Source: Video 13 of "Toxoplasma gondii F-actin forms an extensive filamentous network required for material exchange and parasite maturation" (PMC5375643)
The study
The authors express an actin chromobody, a small camelid antibody that binds F-actin, in the parasite Toxoplasma gondii. They use it, with an actin knockout and actin drugs, to ask where F-actin is and what it does while parasites grow inside host cells (human foreskin fibroblasts) in a parasitophorous vacuole.

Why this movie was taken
It belongs to the part on material inside the vacuole but outside the parasites. Live intracellular parasites stably express GAPM1a-YFP, an integral membrane protein (green, outlining the parasites), and transiently express Cb-Halo, the F-actin chromobody (red). The colour assignment is inferred from the frames. Unbound chromobody also gives a diffuse signal in the parasite cytosol. No drug is mentioned for this movie. Single panel showing one vacuole. The caption says one image per second; the printed clock (min:s) runs from 00:00 to 01:52 over 151 frames, so the exact interval is unsure. Scale bar 5 µm.

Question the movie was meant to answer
How does GAPM1a-YFP signal outside the parasites behave over time, and what, if any, is its spatial relation to the chromobody signal?

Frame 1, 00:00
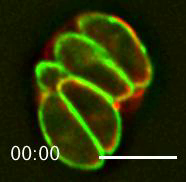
Several *Toxoplasma* tachyzoites share a parasitophorous vacuole inside a fibroblast. Each parasite is bounded by a pellicle: a plasma membrane over flattened alveolar sacs, the inner membrane complex. From other work, GAPM1a spans the membranes of that complex and helps tie it to the underlying microtubules, which keep the parasite rigid (PMC6344517), so GAPM1a-YFP should trace the parasite cortex. Dividing parasites build daughters internally and often stay connected at their basal ends through a residual body. F-actin is known to support these connections (PMC6372287) and to extend through the vacuole as filaments. The movie asks whether GAPM1a-bearing material also lies outside the parasites, and whether it moves with F-actin.

Here, four large parasites lie packed side by side, their GAPM1a outlines continuous and strongest where neighbouring pellicles abut and cannot be resolved separately. None shows obvious internal daughter scaffolds in this plane. A smaller GAPM1a-lined loop is wedged between two parasites at one side; it could be the tip of another parasite cut by the focal plane or membrane outside the parasites, and one frame cannot decide. Chromobody is enriched at the cortex of at least two parasites: along the free flank of the outermost one, and around the tip and far end of the third one in from it. It also fills a bright focus where parasite ends meet, a patch between the ends of the outer two, and the corner beneath the wedged loop, probably vacuolar F-actin, though out-of-focus parasite cytosol could contribute to the dimmer haze.

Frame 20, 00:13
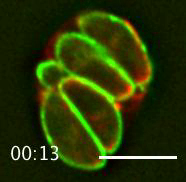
GAPM1a-bearing membrane now appears outside a parasite outline: at 00:13 a small, thin, forked or looped profile projects from the end of the outermost parasite into the space beside its neighbour. Only a faint hint lay there at about 00:09, so it emerged within seconds. That is too fast for new pellicle to be built, so existing membrane probably moved or swung into the focal plane.

The chromobody patch that filled this gap changes at the same time. At 00:00 it lay close against the outermost parasite's end; by 00:13 it has lost roughly 40% of its signal and thinned to an arc standing off that end, and the new membrane lies in the space between. F-actin could have made room for the membrane, drawn it in or simply turned over beside it; the shared timing suggests a link but does not show attachment.

Chromobody has also redistributed inside the parasites. The outermost parasite's cortical band weakens along its upper flank while signal strengthens inside its end nearest the new membrane, and the neighbouring parasite's end brightens too. The bright focus at the meeting point dims.

The wedged loop looks rounder but stays in place, its identity still unresolved. The four large parasites hold their shape and packing, so the extra-parasite membrane is moving much faster than the cells.

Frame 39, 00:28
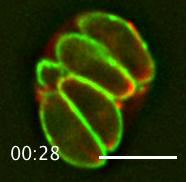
The GAPM1a-bearing material outside the parasites is flexible and mobile. In the gap between the two outer parasites' ends, the forked profile is a short strand leaning out from the junction of the two pellicles until about 00:19, folds into a tiny ring or knot against the outermost parasite's end at 00:20, and stands free as a compact spot, clear of both pellicles, by 00:24–00:26. By 00:28 it is a fainter, blurred profile drawn back toward the second parasite's end. A thin tubule or vesicle swinging through the focal plane would explain this; actual scission is possible, but one plane cannot show it. Chromobody outlines the same small space as a thinning arc, and the free spot sits at the arc's outer end, consistent with membrane held or guided by F-actin or simply with crowding.

The wedged loop also bends, from a rounded arc into an angular hook, with a small loop beside its neighbour. Microtubules and the alveolar network normally keep a parasite's pellicle stiff, so this favours loose membrane over a parasite tip. Chromobody lies at the hook's open end, a possible anchor. Meanwhile the four parasites barely change, and chromobody builds further at the second parasite's end, arguing for a sustained F-actin-rich region there.

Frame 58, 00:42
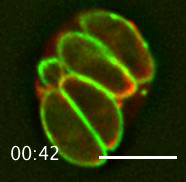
The GAPM1a-bearing material in the gap between the outer parasites switches back and forth between forms. It had stood free as a spot a few seconds earlier, but at 00:30–00:33 it is again an irregular, branched profile joined to the second parasite's end. By 00:36 it has recompacted into a spot separate from both pellicles, and it stays that way through 00:42, shifting only a fraction of a micrometre. Such reversal fits a tubule seen now along its length and now end-on, with its connection out of plane, better than a single clean scission; a vesicle that repeatedly touches the pellicle is also possible. The chromobody arc around it thins to a faint trace, but a weak chromobody signal still coincides with the spot at 00:36–00:40, so fine filaments could still hold it.

The wedged loop relaxes from its angular hook to a round arc by 00:42, while the adjacent parasite's end becomes a clearer dome. These joint changes allow for a focal shift and weaken the earlier case for loose membrane over a parasite tip. Chromobody persists at the loop's open side and in the second parasite's end, suggesting locally sustained F-actin.

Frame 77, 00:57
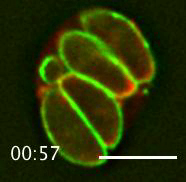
The wedged GAPM1a-lined body keeps changing shape over seconds while the four parasites around it hold theirs. Its arc reaches the neighbouring parasite's pellicle at 00:42–00:45, rounds up at 00:46, narrows to an open C by 00:49, extends an arm back at 00:52, and is a compact, nearly closed ring by 00:57, with a clearer gap from that neighbour. Extra GAPM1a signal fills the corner between adjacent pellicles at 00:49–00:52, then fades, as a flap or tubule crossing the plane would. A focal shift may contribute, but such local, reversible bending again favours pliable membrane outside the parasites, although a parasite tip rocking in and out of focus is not excluded.

Chromobody persists at the ring's base throughout, so F-actin could hold that side while the rest flexes. A second chromobody signal brightens briefly on the body's other side, at the tip of the third parasite, strongest at about 00:43–00:46 and weaker by 00:49, just as the arc lets go of the neighbouring pellicle. Actin at that contact could take part in the movement, but a single coincidence does not show it. In the opposite gap, the small GAPM1a spot only jiggles, suggesting confinement or a tether rather than directed transport. Chromobody also stays concentrated in the second parasite's end.

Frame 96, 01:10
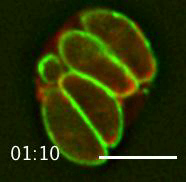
The chromobody-rich site beneath the wedged body is remodelling faster than the membranes around it. At 00:57–00:58 it is one patch at the corner of the adjacent parasite's end. By 01:04–01:06 it has spread into two or three linked foci reaching onto that parasite's shoulder, and by 01:10 these have blurred into one band running from the corner to the shoulder. A flexing filament bundle or rapid actin turnover would explain this, as would filaments crossing the focal plane. At 01:04–01:07 a small GAPM1a spot resolves at the vacuole edge, outside the adjacent parasite's outline and directly among the chromobody foci, before merging again with that parasite's flatter end by 01:10. It is the clearest candidate so far for extra-parasite membrane sharing a place with F-actin, though overlap at this resolution does not show binding.

The wedged body lengthens modestly from a compact ring into a taller arc, its base still next to this site, which fits a local anchor. In the opposite gap the GAPM1a spot dims around 01:06 but keeps its place, again favouring confinement. Chromobody in the second parasite's end, which had been steady, falls by about a sixth. More widely, chromobody becomes less concentrated and more diffuse across the vacuole, while GAPM1a outlines stay sharp; filament loss fits this better than a focal shift does.

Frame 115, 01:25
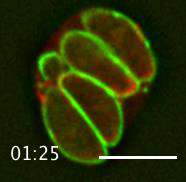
The chromobody-rich site beneath the wedged body reorganises again, from a blurred corner-to-shoulder band at 01:10 into separate foci. Signal builds between the body's base and the adjacent parasite's end by 01:18–01:22. By 01:25 one focus sits on that parasite's shoulder and weaker signal crosses the gap. The small spot at the vacuole edge that was seen at 01:04–01:07 stands out again between them and carries both GAPM1a and chromobody. A dynamic F-actin network in the residual-body or vacuolar space could do this by filament sliding or turnover. The mixed spot may be membrane held on actin, but overlap in one image at this resolution cannot prove binding.

The wedged body relaxes into a broader open arch while its base stays beside this site, again consistent with a local anchor. In the opposite gap, the GAPM1a spot holds its position and remains compact, with only faint chromobody nearby, so no directed transport is visible. Chromobody stays enriched in the second parasite's end but weakens in the far end of the third, while all four parasites keep their shape.

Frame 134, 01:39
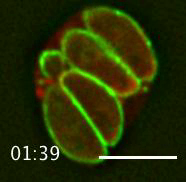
The F-actin-rich site beneath the wedged body settles into a steadier arrangement. The chromobody focus that overlapped the adjacent parasite's shoulder at 01:25 pulls clear of its pellicle by about 01:30, then stays as a rounded patch through 01:39. This places it outside that parasite, probably as a filament bundle or actin-rich residual material in the vacuolar space, though out-of-focus signal could contribute. A second focus persists at the wedged body's base.

The small mixed spot at the vacuole edge keeps its GAPM1a and chromobody signals and its place beside these foci for the whole interval. For its GAPM1a it carries more than twice the chromobody of the isolated gap spot, although spill-over from the two neighbouring foci may add to this. That makes a chance crossing less likely and supports membrane held in an actin network, without proving binding. The wedged body only flexes modestly, its free arm curling inward by 01:39.

In the opposite gap, the GAPM1a spot stays put and dims only slightly, so confinement still fits better than transport. Chromobody in the second parasite's end is also weaker at 01:39, as is sharp chromobody signal over much of the vacuole. GAPM1a outlines remain as crisp as before, so loss of filaments or release of chromobody into the cytosol is a better explanation than a change of focus.

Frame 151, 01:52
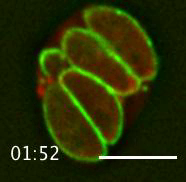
GAPM1a-bearing material outside the parasites mostly keeps its positions, and the neighbouring F-actin rearranges locally. Beneath the wedged body, the chromobody streak at its base dims by about 01:50 and is a compact focus at 01:52, while the patch beside the adjacent parasite's shoulder persists. Filament turnover or a bundle tilting through the focal plane could explain this. The small mixed spot stays between these foci with both signals to the end, so membrane held by actin remains plausible but unproven. The wedged body barely flexes, its free arm still ending near this site.

In the opposite gap, the GAPM1a spot makes one brief excursion: at about 01:48 GAPM1a signal bridges it to the second parasite's end, and by 01:51 it is again a separate spot. This resembles the branched profile of 00:30–00:33 and supports a persistent out-of-plane connection to that pellicle, or repeated contact with it. Inside that parasite's end, chromobody splits into two weaker foci from about 01:43 and has faded further by 01:52.

Across the movie, the extra-parasite membrane moves fast but locally, while chromobody becomes steadily less concentrated and more diffuse. The actin-rich site below the wedged body is the main exception and stays bright. Tethering by F-actin fits that site, but confinement or a fine membrane connection could hold the gap spot.

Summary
Four tachyzoites share a vacuole, each held in shape by a stiff pellicle that GAPM1a outlines. Between them lie softer GAPM1a-bearing structures and chromobody-labelled material, probably F-actin in the vacuolar or residual-body space. The parasites barely change shape, while this material rearranges over seconds. In the gap between the two outermost parasites' ends, a forked profile appears by 00:13 as the chromobody patch there thins to an arc. It becomes a free spot at 00:24–00:26, a branched profile joined to the second parasite's end at 00:30–00:33, and a spot again from 00:36. It then stays within about 0.3 µm, apart from a brief bridge back to that end at 01:48. On the other side of the vacuole, a wedged GAPM1a-lined body bends into a hook (00:28), nearly closes as a ring (00:57) and reopens as an arch (01:25). Chromobody at its base spreads at 00:57–01:10, then forms separate foci that persist from 01:25. Across the vacuole, chromobody loses about half its contrast by 01:52 while its total signal stays constant. GAPM1a outlines stay equally sharp, so a change of focus does not readily explain this.

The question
The movie answers partly. GAPM1a-YFP outside the parasite outlines is dynamic but local: it changes form reversibly within seconds, without sustained transport. In the study's Video 3, by contrast, an extracellular GAPM1a vesicle is tracked over micrometres. Its relation to chromobody differs between sites. The gap profile first lies inside a chromobody arc (00:13–00:28), then persists as a spot with little chromobody (00:45–01:52). The wedged body keeps its base beside chromobody throughout. A small spot among those foci, seen at 01:04–01:07 and again from 01:25 to the end, carries both signals, with more than twice the chromobody for its GAPM1a that the gap spot has. F-actin could anchor this material, but overlap or adjacency in one plane does not show binding or force. The wedged body may also be a parasite end, so the gap structure and the mixed spot are the safer extra-parasite examples. Their source is not shown; remnants of the mother's inner membrane complex are one candidate, though in other work most of that membrane is recycled into daughters (PMC4134349).

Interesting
1. The wedged body and the adjacent parasite's end both have weak or open GAPM1a outlines facing the chromobody foci (01:25, 01:52). They may be two basal poles joined through an actin-rich residual body, which would make the wedged body a fifth parasite. In the study's Video 12, chromobody likewise gathers where the basal ends of paired parasites meet, on both sides of a four-parasite vacuole. Confidence is low to moderate. Fast volumetric imaging with an apical marker, or correlative electron microscopy, would test this.

2. Chromobody shifts from sharp to diffuse throughout the vacuole. The outermost parasite's cortical band fades steadily and is gone by about 01:39, the meeting-point focus halves, the second parasite's end weakens after about 00:57, and cytosolic signal rises in three of the four parasites. Filaments may be disassembling and releasing chromobody. In the study's Video 10 chromobody contrast holds steady over 34 s, and in Video 9 a calcium ionophore breaks filaments up before egress; light stress or a calcium rise could therefore be involved here, though no egress is seen. I am confident of the shift, not of its cause. A calcium reporter, lower light dose and jasplakinolide to stabilise filaments would test it.

3. Small bright GAPM1a spots on the outermost parasite's free cortex keep their places throughout. In other work GAPM proteins gather in rings about 250 nm wide, mostly at alveolar-plate sutures and immobile for up to 90 min, possibly micropores or a tagging artefact (PMC6344517). These spots are probably the same structures. Confidence is high for persistence, moderate for identity. Super-resolution imaging with a suture marker would test this.

